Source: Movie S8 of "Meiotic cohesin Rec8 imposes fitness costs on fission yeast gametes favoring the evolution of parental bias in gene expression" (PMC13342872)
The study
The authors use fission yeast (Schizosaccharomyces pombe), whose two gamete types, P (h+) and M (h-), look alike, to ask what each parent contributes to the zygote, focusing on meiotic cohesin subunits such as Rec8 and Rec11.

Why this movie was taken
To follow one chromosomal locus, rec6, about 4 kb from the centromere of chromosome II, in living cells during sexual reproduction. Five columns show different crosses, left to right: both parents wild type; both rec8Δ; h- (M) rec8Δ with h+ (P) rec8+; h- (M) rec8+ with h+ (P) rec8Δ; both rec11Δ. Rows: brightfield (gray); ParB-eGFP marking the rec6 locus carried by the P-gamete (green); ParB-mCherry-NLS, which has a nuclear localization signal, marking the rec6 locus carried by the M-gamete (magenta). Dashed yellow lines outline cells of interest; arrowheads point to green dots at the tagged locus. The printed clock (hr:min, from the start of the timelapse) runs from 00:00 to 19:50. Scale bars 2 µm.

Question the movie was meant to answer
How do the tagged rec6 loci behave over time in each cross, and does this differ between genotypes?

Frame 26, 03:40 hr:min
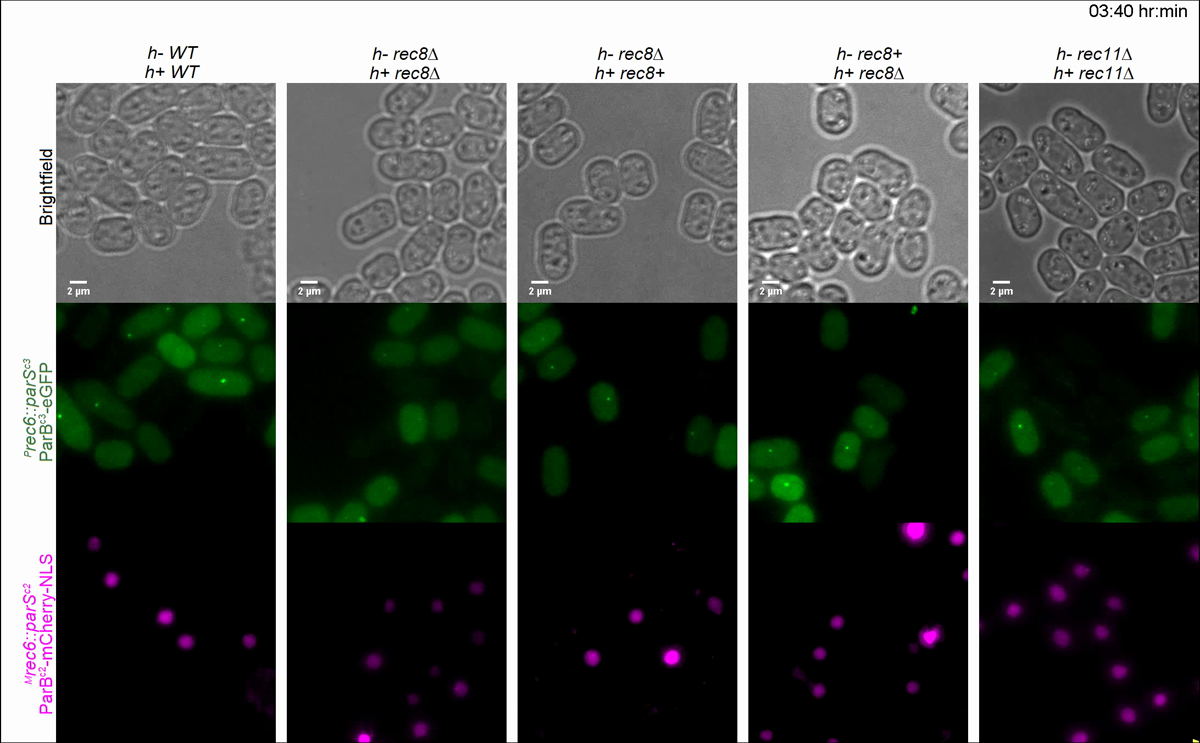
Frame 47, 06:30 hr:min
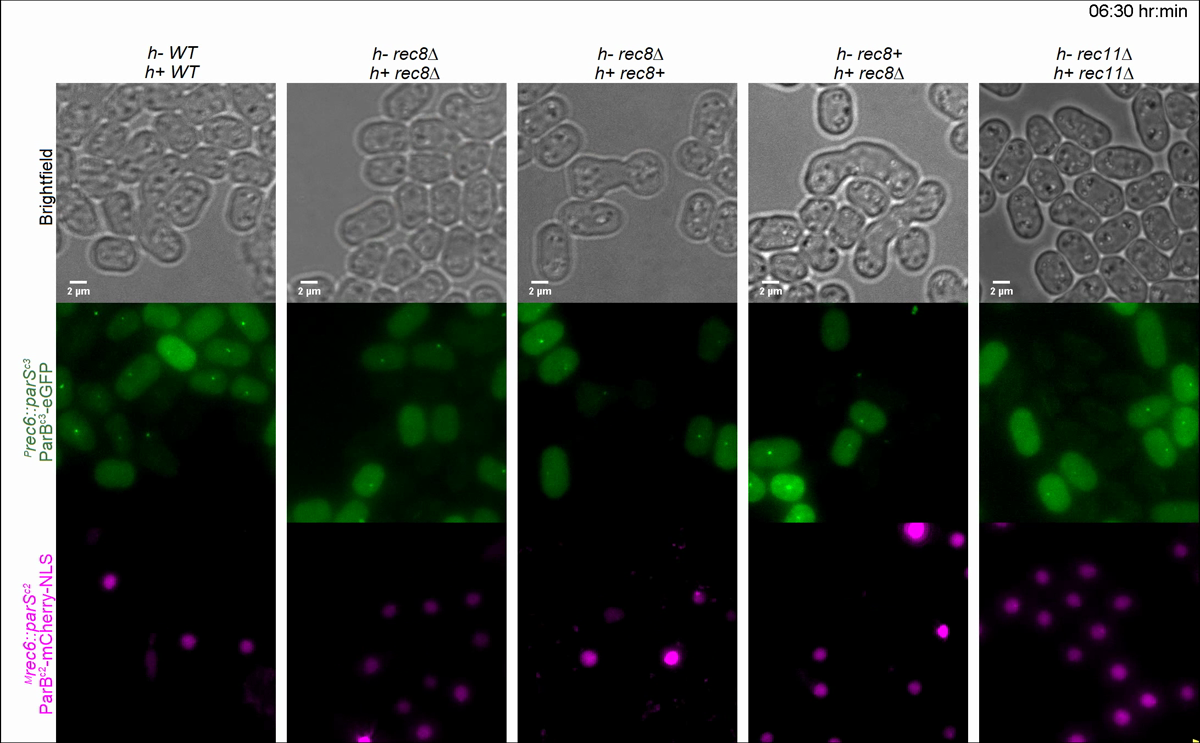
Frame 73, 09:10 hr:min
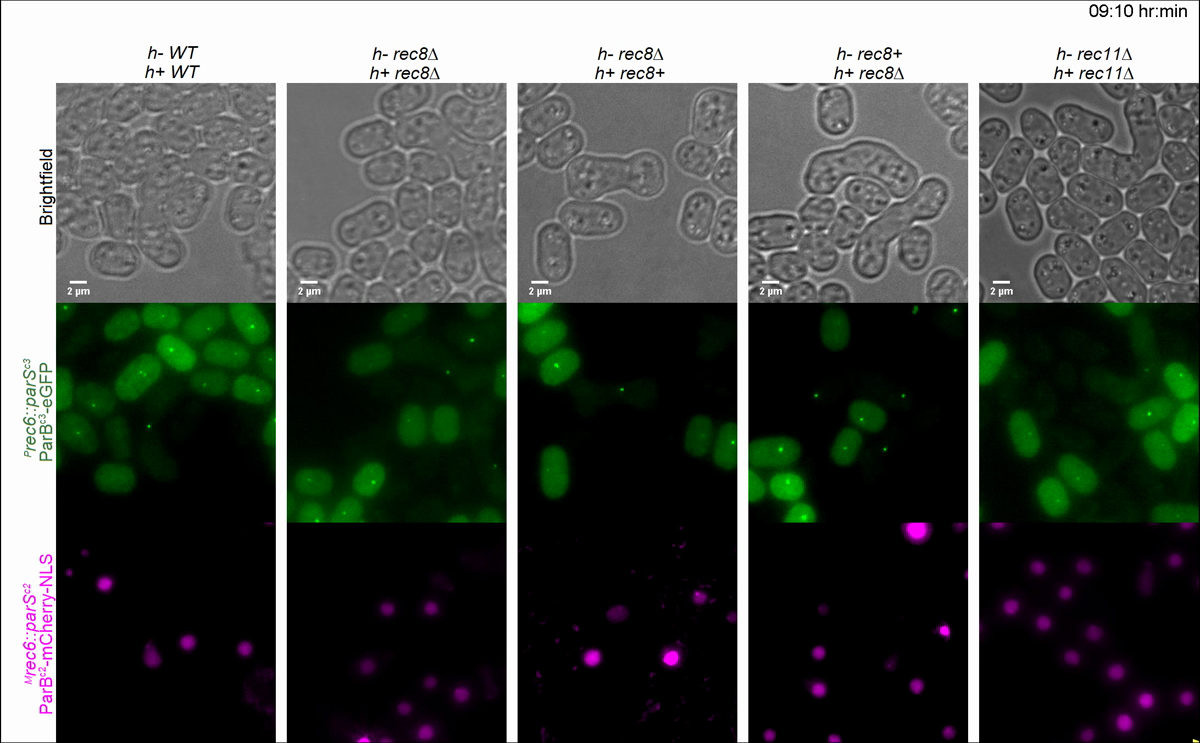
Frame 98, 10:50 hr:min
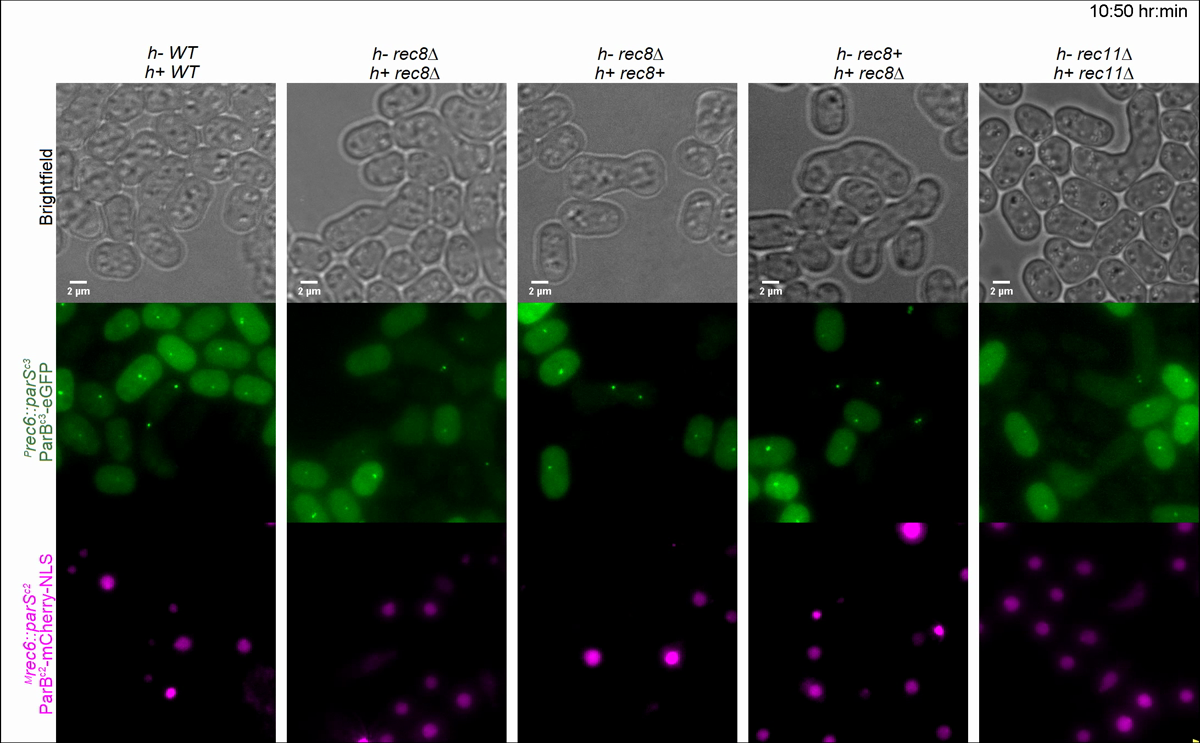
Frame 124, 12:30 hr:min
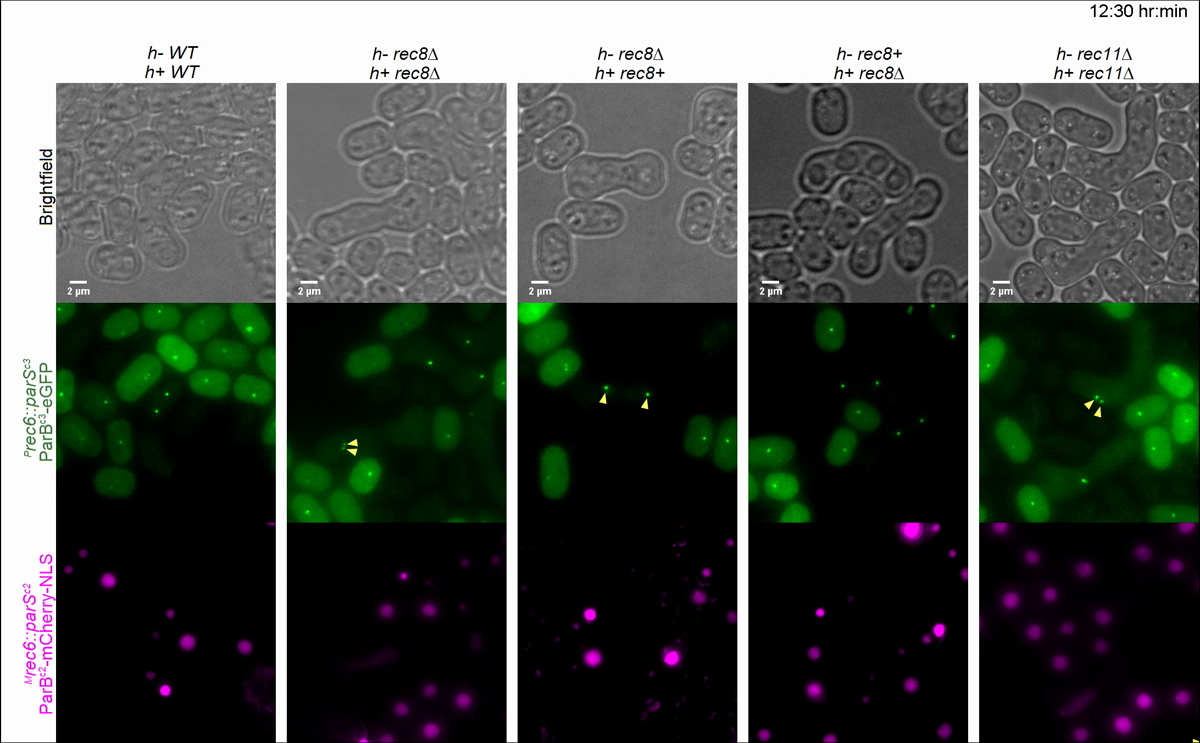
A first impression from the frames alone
Neighbouring zygotes of the same genotype segregate P sisters in opposite ways, despite similar timing. Seen: the curved zygote sends one P sister to each end at the first division (08:50). Its neighbour keeps both in one daughter (10:20) and parts them within one arm at 11:10. In both, fusion to meiosis I takes about 4 h and meiosis I to the next separation about 50 min, so a grossly different timetable does not explain the split. Known: Rec8 must be loaded around premeiotic replication to establish meiotic cohesion. Inference: Rec8 from the M parent may arrive near a threshold amount or time on P chromosomes, giving all-or-none outcomes per centromere. Alternatively, equational centromeres may be oriented at random once Rec8 is low, so that sisters co-segregate by chance.

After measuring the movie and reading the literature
Neighbouring zygotes split sister chromatids differently
When only the M parent supplies the cohesin Rec8, two neighbouring fission yeast zygotes handle the P parent's sister chromatids differently at the first meiotic division, and the paper already counts this mixture, with roughly one zygote in ten behaving abnormally.

The first reader saw correctly, but the result is published and its cause cannot be decided here. Rec8 and segregation were not recorded in the same cell, S phase is unmarked, and the M homologue gives no usable dot.

In the cross where only the M parent carries rec8, the two outlined zygotes differ: 1 equational, 1 reductional. In the curved zygote one rec6 focus becomes two, 9.8 µm apart at opposite ends, between 08:40 and 08:50; both jump inward at 09:40, which I read as meiosis II. In the neighbour one nucleus becomes two between 10:10 and 10:20, with all green signal in the upper-right one. Two foci 0.4 µm apart, close to the resolution limit, are seen at 10:50-11:00 and part to 4.8 µm at 11:10. Scored the same way, wild type is reductional in 2 of 2 zygotes and double rec8Δ equational in 2 of 2.

Timing agrees. Loss of mCherry from the M nucleus gives about 4 h 05 min from fusion to meiosis I in both. The fall in GFP gives about 4 h 40 min and 5 h, so the absolute value depends on the criterion, while the difference stays within about 20 min.

Fig. 2J counts both outcomes, n≥75: about 9% equational for the P locus in this cross, about 3% for the M locus, none in wild type, about 95% in double rec8Δ (by eye). Fig. 2H displays a zygote I identify as the curved one. The pair is one of the minority and one of the majority. The movie caption does not mention the reductional neighbour.

On cause, a Rec8 threshold is possible: M-only Rec8 is low and spread at S phase (Fig. 2D). Against it, nothing ties amount to outcome, and the P versus M locus contrast is not significant with illustrative counts (p=0.17). Random orientation of all centromeres does not fit 9%, though a random subset would make about one in ten reductional zygotes a chance result. Correction of frequent bi-orientation is also possible: homologues still disjoin in this cross (SI Fig. S5C), and fission yeast lacking Moa1 shows 11% equational meiosis I with the rest rescued by chiasmata (PMC10917647; compare PMC8061696).

Seen: opposite outcomes in two zygotes with similar timing. Untested: why. Nothing in the observation remains new; only whether Rec8 at one centromere predicts its orientation is open.

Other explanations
1. Random orientation, the neighbour co-segregating by chance. For: low Rec8 could weaken mono-orientation. Against: about 9% equational is far from 50% (P about 6e-14 if 7 of 75). If only a subset were random, about 10% of reductional zygotes would be chance; if that subset behaved like rec8Δ, about 0.5% (from by-eye rates). A random subset is therefore not excluded. About 10% for this neighbour.

2. Bi-orientation is common but usually corrected through chiasmata or shugoshin, and the curved zygote escaped. For: moa1Δ gives 11% equational, the majority reductional because of chiasmata; Sgo1 and error correction suppress equational outcomes; homologue non-disjunction stays near zero in this cross (SI Fig. S5C), so homologue links largely work. Against: untested here. About 35%; can act together with low Rec8.

3. Timing. Against: intervals agree to about 20 min by either criterion. For: 10-min sampling, a 30-60 min disagreement between criteria and no S-phase marker leave small differences open. About 10%.

4. Tracking, splice or focus artefact. Against: continuous foci, dividing nuclei, authors' arrowheads, controls 4 of 4 as expected. Under 3%.

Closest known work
PMC13342872 (opened, source): same cross, locus and mixed outcome, counted. Nothing is left as new in the observation; only the per-zygote cause is open.

PMC10917647 (opened): nearest outside paper. moa1Δ gives 11% equational meiosis I at a tagged centromere, the majority reductional because of chiasmata. Same kind of mixed outcome; cause is a mono-orientation factor, not parental Rec8.

PMC8061696 (opened): chiasmata, error correction and Sgo1 decide whether sisters segregate equationally; no Rec8 dosage in the passages read.

PMC3053323 (Hirose 2011): tried, not available. PMC10994779: abstract only.

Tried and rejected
Splices: frames repeat at annotations and column 4 is frozen after frame 166; the key transitions fall on unique times.

More zygotes in this field: only the two outlined ones could be followed whole. Foci appear at the upper-right edge from about 11:30, but that cell is cut off and was not scored.

M homologue: ParB-mCherry-NLS labels nuclei and gave no reliable locus dot.

P versus M locus contrast: not significant with illustrative counts, p=0.17.

S5 as a link from Rec8 to outcome: no locus tag; inspected only, not measured.

